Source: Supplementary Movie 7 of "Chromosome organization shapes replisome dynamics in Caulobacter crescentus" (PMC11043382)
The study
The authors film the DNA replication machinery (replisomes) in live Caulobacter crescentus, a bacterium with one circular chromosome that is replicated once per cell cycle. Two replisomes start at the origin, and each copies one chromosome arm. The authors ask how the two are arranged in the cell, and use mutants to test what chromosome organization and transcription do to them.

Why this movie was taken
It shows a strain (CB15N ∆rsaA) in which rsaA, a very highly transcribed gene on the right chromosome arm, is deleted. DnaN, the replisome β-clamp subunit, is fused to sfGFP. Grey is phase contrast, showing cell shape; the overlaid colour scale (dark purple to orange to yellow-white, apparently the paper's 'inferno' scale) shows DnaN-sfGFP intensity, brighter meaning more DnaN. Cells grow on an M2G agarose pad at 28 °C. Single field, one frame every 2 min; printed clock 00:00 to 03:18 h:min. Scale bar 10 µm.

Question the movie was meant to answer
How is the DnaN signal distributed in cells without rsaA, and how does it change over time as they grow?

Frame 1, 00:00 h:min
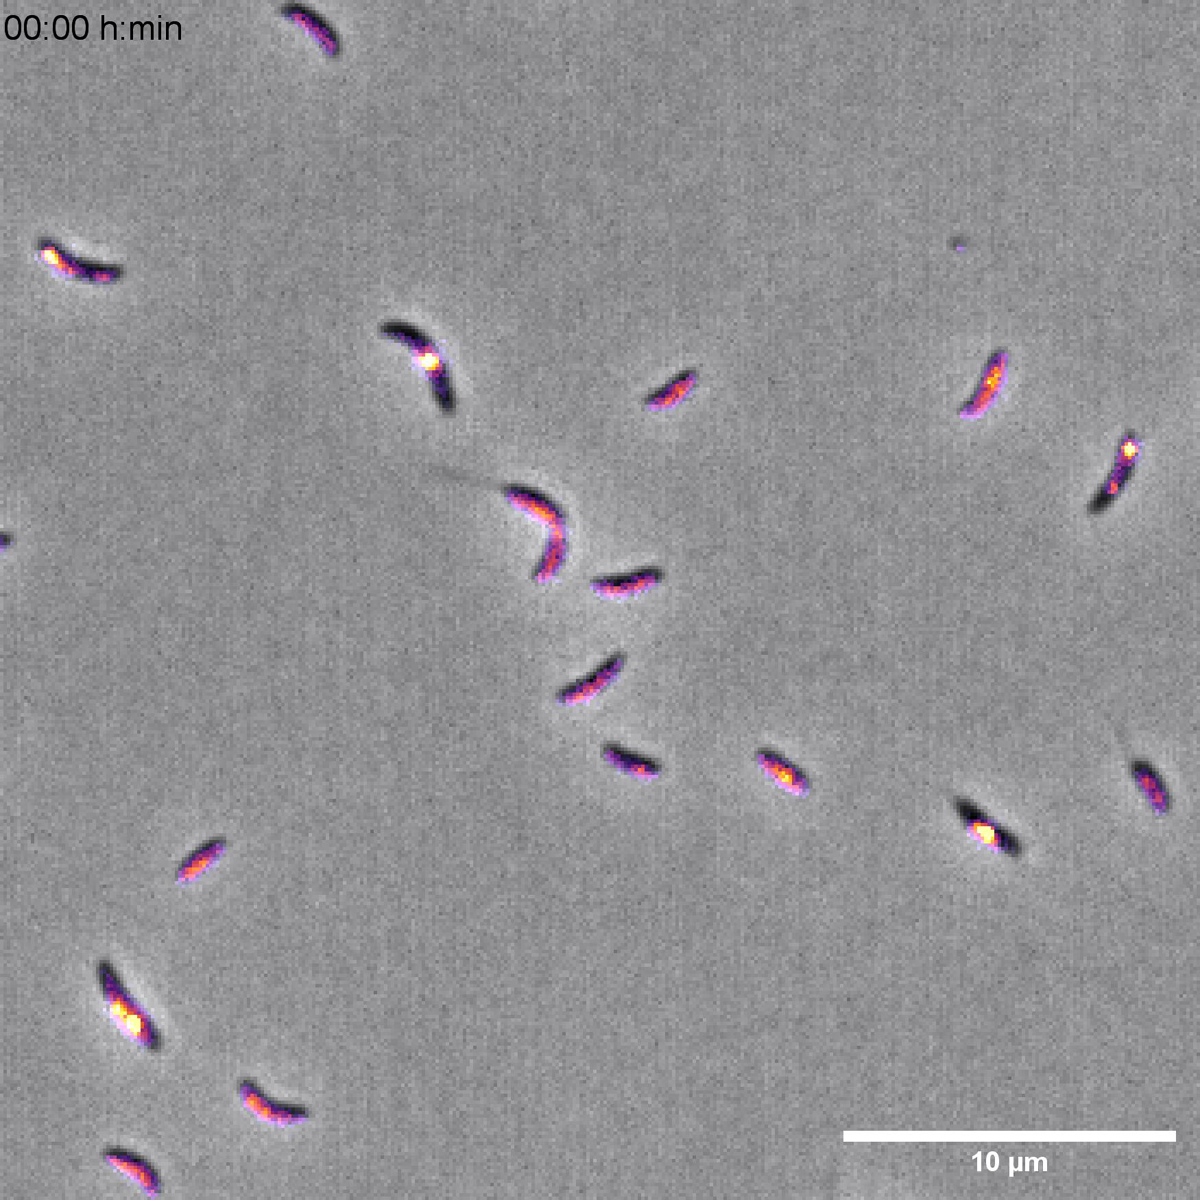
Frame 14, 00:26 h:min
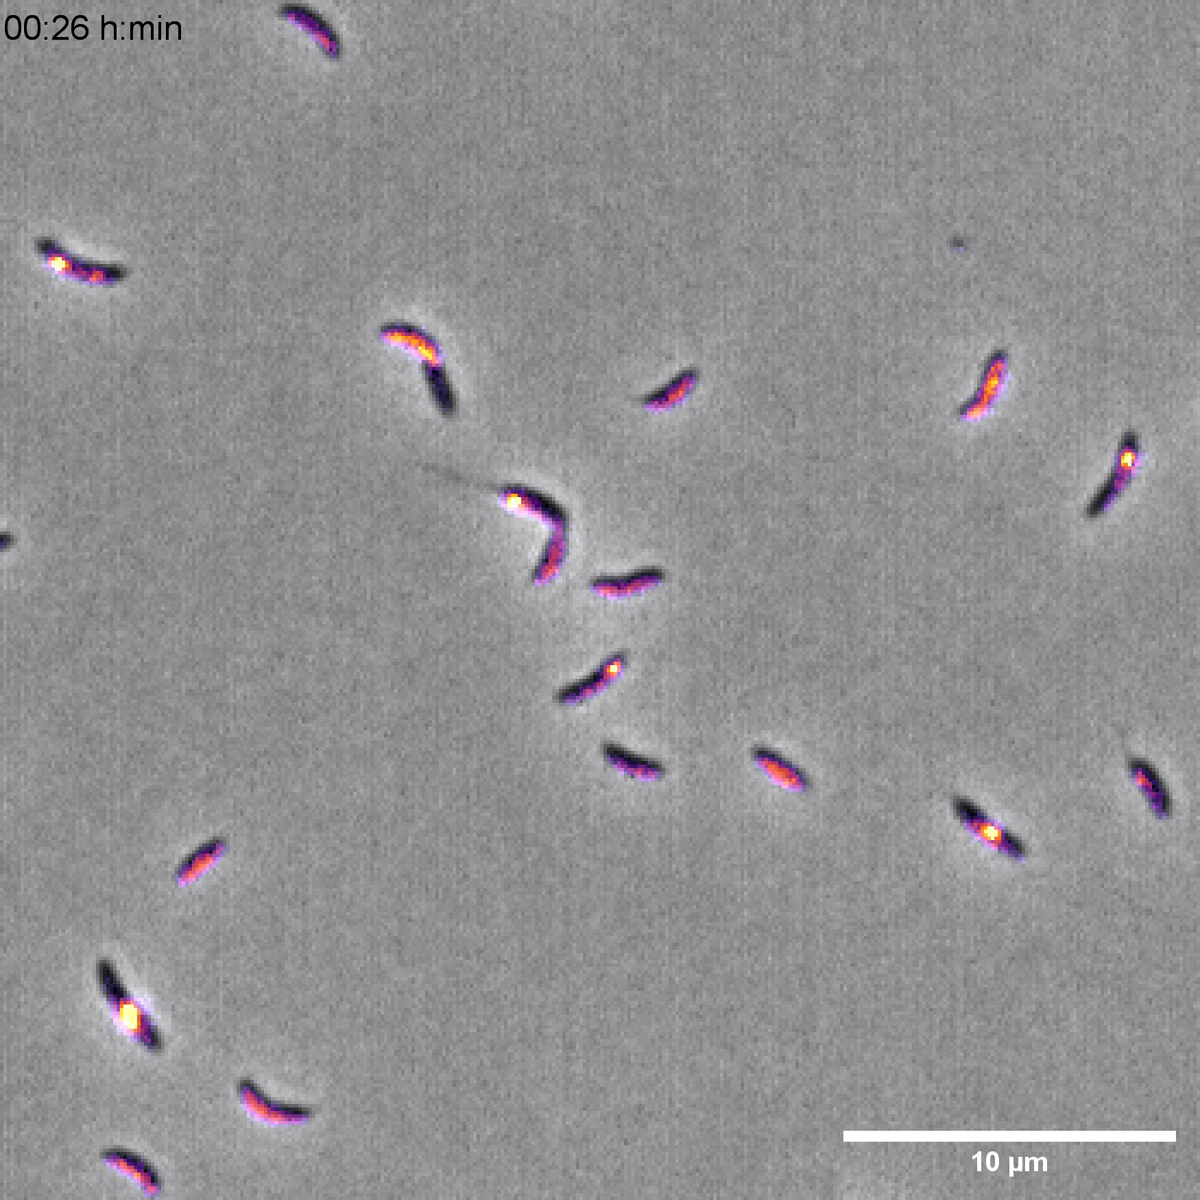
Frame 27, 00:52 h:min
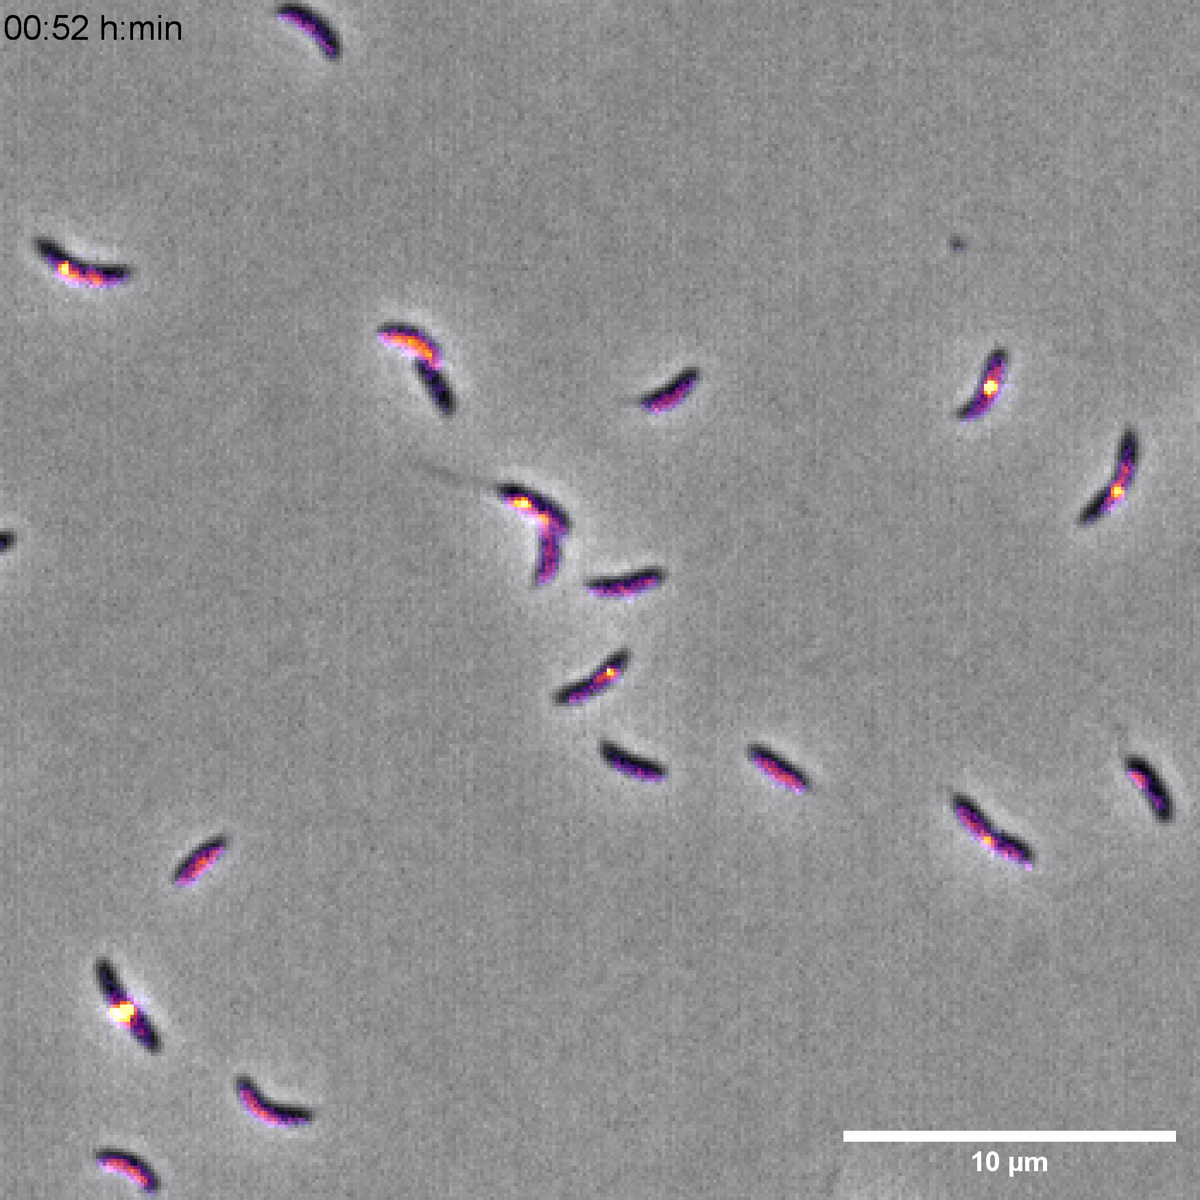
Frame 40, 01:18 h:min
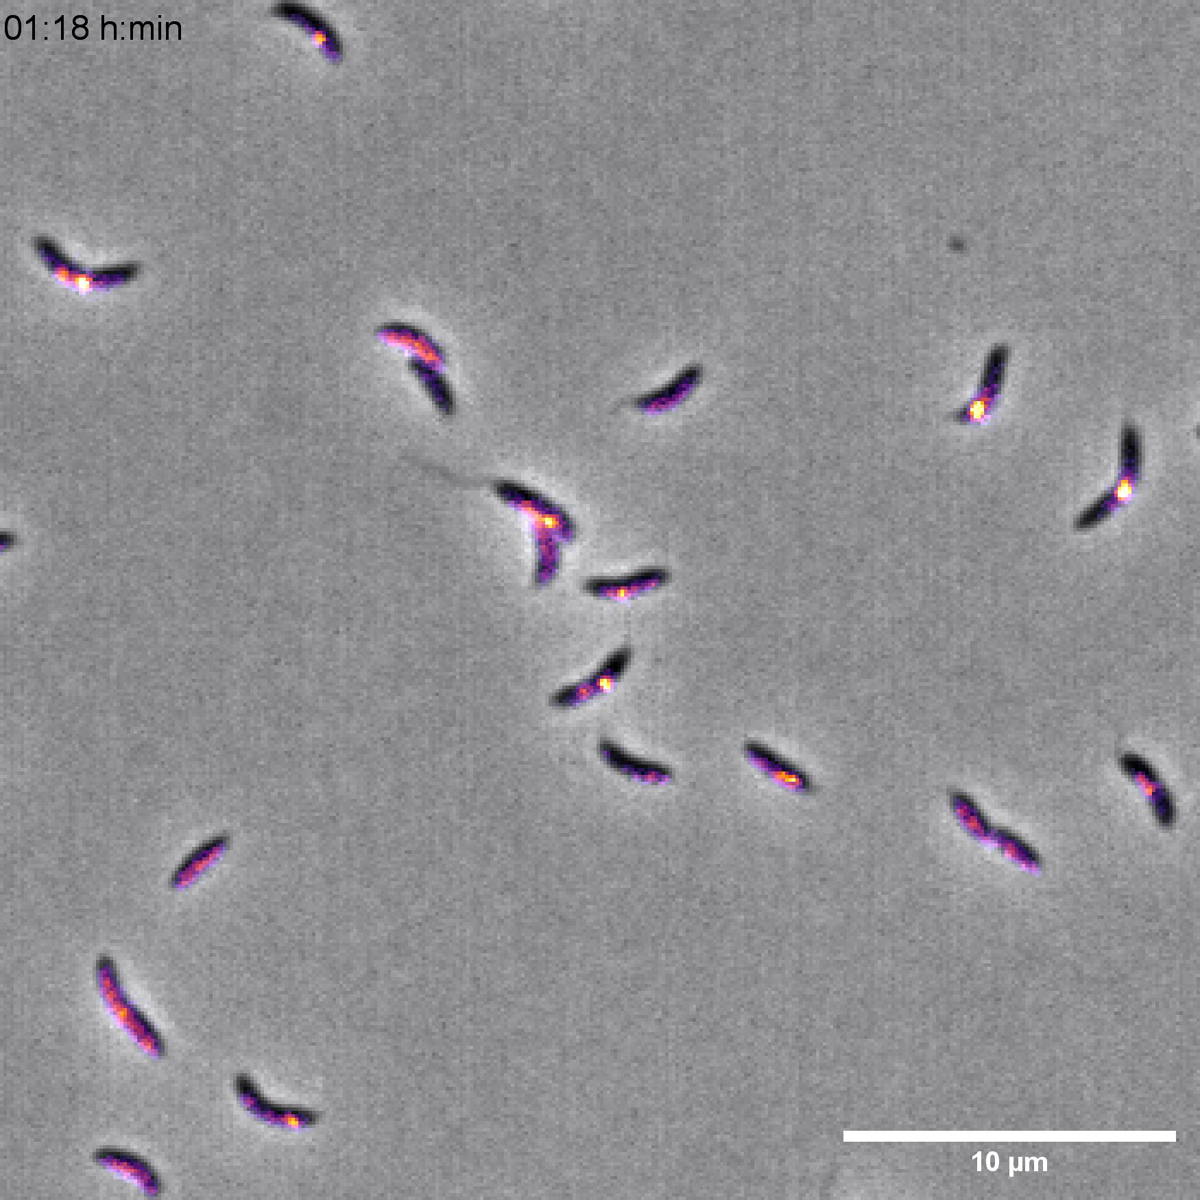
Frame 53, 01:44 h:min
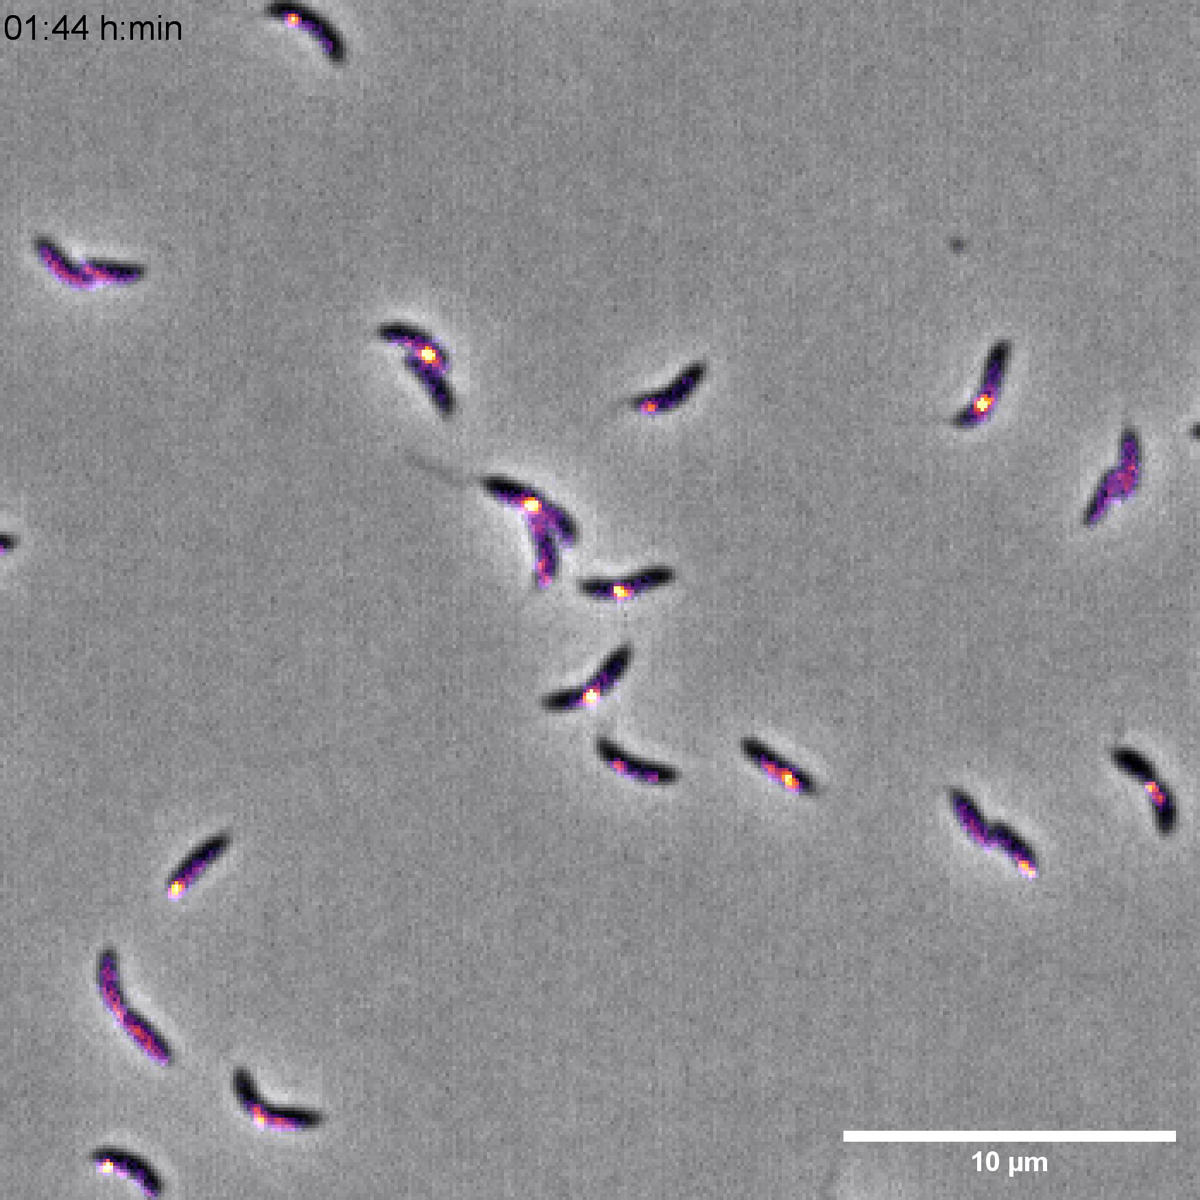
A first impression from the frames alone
Four dividing cells deliver almost all released clamp to one daughter. Frames show a focus at or beside the constriction disappearing, after which one half fills with diffuse DnaN and the other stays dark. My earlier estimate was about six- to sevenfold, against about 1.2- to 1.5-fold in cells that share. Free clamp should mix through an open cell within seconds, so the simplest inference is that cytoplasmic sealing came before clamp release in these cells. The order of termination and compartment closure then varies between cells of one strain, and a late fork can cause large inheritance noise in an essential replication protein. It may be a general Caulobacter feature rather than an effect of losing rsaA.

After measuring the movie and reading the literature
One daughter sometimes keeps nearly all released clamp
In 9 of 53 scored Caulobacter divisions in five strains, the sliding clamp released when DNA copying ended stayed almost entirely in one half of the cell, probably because the halves were already sealed, which was not tested directly.

Untested first: nobody bleached one half or followed a second free protein here, so sealing is inferred. The one timing test the movies allow did not separate the classes.

When a Caulobacter cell finishes copying its chromosome, the DnaN spot vanishes and the clamp spreads through the cytoplasm. Usually both future daughters receive it. In 4 of 15 scored releases in this movie one half fills and the other stays dark, with display ratios of 6.4 to 12.6; the other 11 give 1.0 to 1.6. The first reader's four cells are real.

Over five strains, 9 of 53 releases are clearly unequal, 4 are intermediate (2.3 to 2.8) and 40 are below 2. One is wild type (1 of 10), one rsaA+ (1 of 9), three smc-deleted (3 of 10); flip1-5 has none of 9. Loss of rsaA is therefore not required, and the counts cannot rank strains.

The best evidence is that the dark half did not rise at release in any of the 8 unequal cells with a usable earlier value, while the other half did. In two cells, filling stops at the waist while a spot remains. Phase contrast of the dark half is normal. The difference lasts until the daughters snap apart 8 to 14 minutes later in 4 timed cells. A free clamp should cross an open neck far faster, under an assumed diffusion rate.

Several measurements cut the other way. Unequal cells should release closest to separation, yet 10 of 16 timed sharing cells fall within the same 14 minutes (p = 0.12). The poorer half rose in only 28 of 40 sharing cells, and single frames there reach 3.2-fold. One dark half appears to brighten after the snap, probably because the touching daughters were cut wrongly. The position of the terminus may matter as much as timing: the wild-type cell's last spot lay wholly on one side, and that division may be abnormal.

The source paper partly shows this. The last panel of Fig. 6d(i), an rsaA+ cell, has faint diffuse signal in one half only, while 6d(ii) has both. The authors describe termination away from the division site and do not mention partitioning. Supplementary figure images, including those for this strain, could not be opened. Compartmentalisation as a division step is known.

What is left as new is a count and a flat dark half: a real but modest observation, probably a consequence of known sealing. What it does to the poor daughter is unknown.

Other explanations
1. Clamps stay DNA-bound in one half (0.12). For: the paper describes residual DnaN on DNA behind forks. Against: smooth filling within a frame and no drain to the other half for 8-14 min in 4 timed cells.
2. Termination away from the division site, the whole terminus on one side of the waist (0.3 as a contributing cause, compatible with a seal). For: WT cell's focus lies wholly in one half before release; the paper reports this in rsaA+ and its Fig. 6d(i) ends with one-sided signal. Against as sufficient: Fig. 6d(ii) is also off-site and ends in both halves.
3. Damaged or abnormal division. For: neither daughter of the WT cell has a bright focus by frame 100 (a faint spot in the dark one). Not excluded for that 1 cell.
4. Sharing cells may also be sealed, with one replisome in each half. Not excluded; it would also explain the overlapping times.
5. Dark half out of focus or empty (0.03): phase normal. Dim foci appear later in 3 of 9 dark daughters by eye.
6. Display or cutting artefact (0.03 for existence; certain for exact ratios).

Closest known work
Nearest, opened: PMC11043382 (source): same strains, release to diffuse signal, off-site termination in rsaA+, and one unremarked one-sided panel. New here: counts over 53 releases, presence in WT, delta-rsaA and delta-smc, and the flat dark half.
Opened, passages only: PMC5607218: inner-membrane fusion and cytoplasmic compartmentalisation as a step of division, missing in Caulobacter ftsE mutants; no replication protein.
Abstract openings only: PMC7188993 (Z-ring and terminus in Caulobacter), PMC5293282 (DnaN tracking in two other bacteria), PMC5638614 (terminus DNA lost in one daughter of E. coli recB).
From memory, not found or opened: Judd 2003 (compartments close before separation) and Jensen 2006 (membrane closes before termini part). If right, the barrier is known and this is its consequence.

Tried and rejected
Constriction depth as a clock: classes overlap. Release-to-snap time: overlaps, p = 0.12; my earlier wording that unequal cells tend to release later is withdrawn. Weak or absent snaps left untimed (main 410,365; 990,830; 125,1020; 195,870; WT 205,380). Ranking strains: counts too small, display black level differs. Gap with no intermediate ratios: true of main and WT medians, false overall (4 of 53 at 2.3-2.8x, three in delta-smc, with neighbours or early new foci in some). Claim that the poor half always jumps in sharing cells: withdrawn, 28 of 40. Weak next replication in poor daughters: dropped, not measured. Crowded groups unscored, although WT 75,820 may hold another unequal cell.

